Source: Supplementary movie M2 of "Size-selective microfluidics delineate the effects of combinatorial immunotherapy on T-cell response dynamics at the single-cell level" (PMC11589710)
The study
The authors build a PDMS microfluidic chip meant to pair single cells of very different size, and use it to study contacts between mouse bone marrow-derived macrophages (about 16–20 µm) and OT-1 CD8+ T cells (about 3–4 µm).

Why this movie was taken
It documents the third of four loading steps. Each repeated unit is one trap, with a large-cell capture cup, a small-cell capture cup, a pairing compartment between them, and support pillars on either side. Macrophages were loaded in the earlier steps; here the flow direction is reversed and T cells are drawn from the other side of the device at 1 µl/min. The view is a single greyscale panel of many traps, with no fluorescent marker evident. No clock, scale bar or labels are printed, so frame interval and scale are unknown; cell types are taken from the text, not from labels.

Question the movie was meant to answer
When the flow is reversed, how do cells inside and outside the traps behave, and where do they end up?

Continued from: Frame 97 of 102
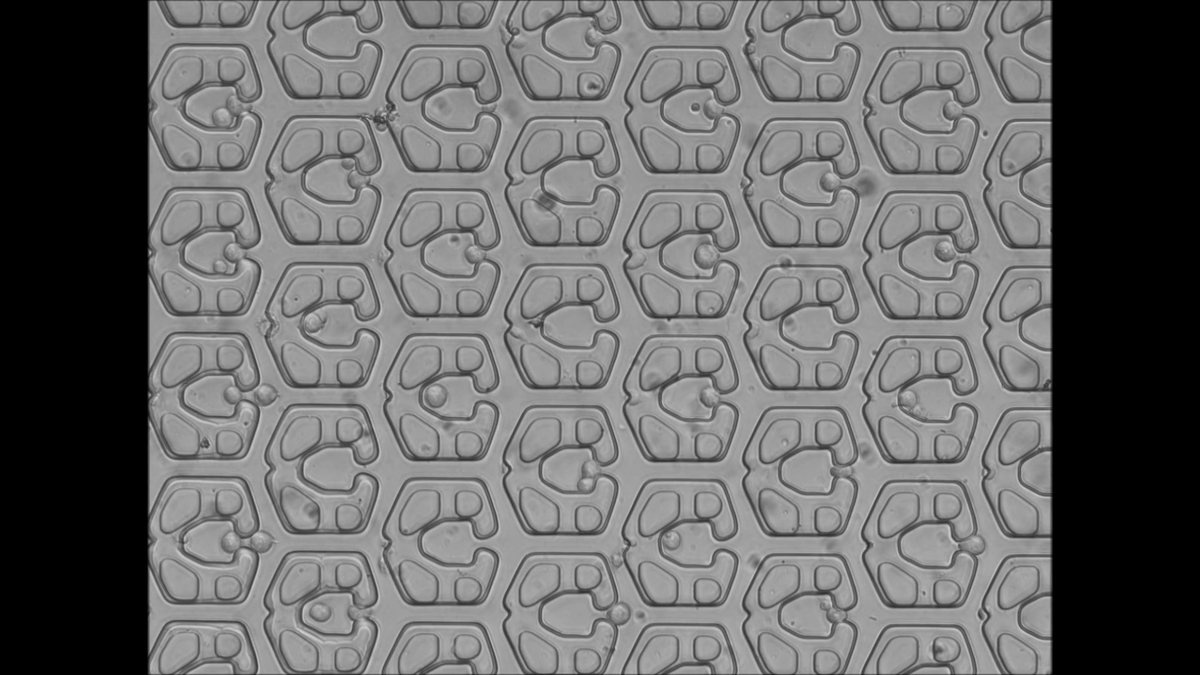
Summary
The array uses flow, cell size and cell stiffness to hold a macrophage close to where a T cell can be delivered. No clock is shown, so times are frame numbers. At frame 1, most enclosed macrophages lie near the closed ends of their compartments, and by frame 13 they have hardly moved. By frame 19, reversed flow has carried at least six to the narrow necks, mostly in one shared step. Others follow by frame 34 and in further shared pushes just before frames 46 and 49, when cells already at necks also settle deeper. The necks hold them, probably because this load deforms them too little to pass. About five still lie near closed ends at frame 97, probably through adhesion or weaker local flow.

From frame 49, small bodies reach the outer notches: new material lies at about nine of 32 notches by frame 61, seventeen by 88 and twenty-one by 97. Many are then squeezed inward through the wall and flatten, showing that fluid enters there. No T cell–macrophage contact is evident.

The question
The movie answers this partly. It is clear for cells inside the traps: reversed flow takes most enclosed macrophages to the inner side of the neck and they are still held there at frame 97. None was seen escaping, though a few at the edge of view could not be followed. For macrophages outside, the expected washout is not supported: several at the mouths at frame 1 remain there at frame 97, probably stuck. For T cells, the evidence is moderate. Compact bodies about two-fifths of a macrophage's width arrive at notches and are drawn inward, as passive capture predicts, but without a marker they cannot be told from fragments. In the authors' movie of the next step, in the same field, similar bodies lie in these passages and numbered arrows mark macrophages with small neighbours, which supports the T-cell reading. Pairing itself is not shown here.

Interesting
First, macrophages release at very different times, and some never do. They may differ in adhesion, perhaps with integrin use or activation state, though local flow could explain it. I am moderately confident that adhesion contributes. Integrin blocking or non-stick coating, with tracer beads to map flow, would test this.

Second, one macrophage at a neck is drawn out in steps: its leading edge jumps by about a fifth of a diameter at frame 49, then its rear follows by nearly as much between frames 88 and 97. This could be viscoelastic yielding, limited by cortex and nucleus. I am confident of the shape change, less of its cause. Controlled pressure with actin and nuclear labels, with and without actin inhibitors, would test it.

Third, compact bodies turn pale and broad as they pass the notch wall. They are probably T cells pressed flat in a shallow gap, which could stress them before pairing; some irregular ones, and those on the fibrous clump, may be dying cells. I am fairly confident of the flattening, less of the identity. Labelled T cells, viability dyes and a measured gap height would test it.

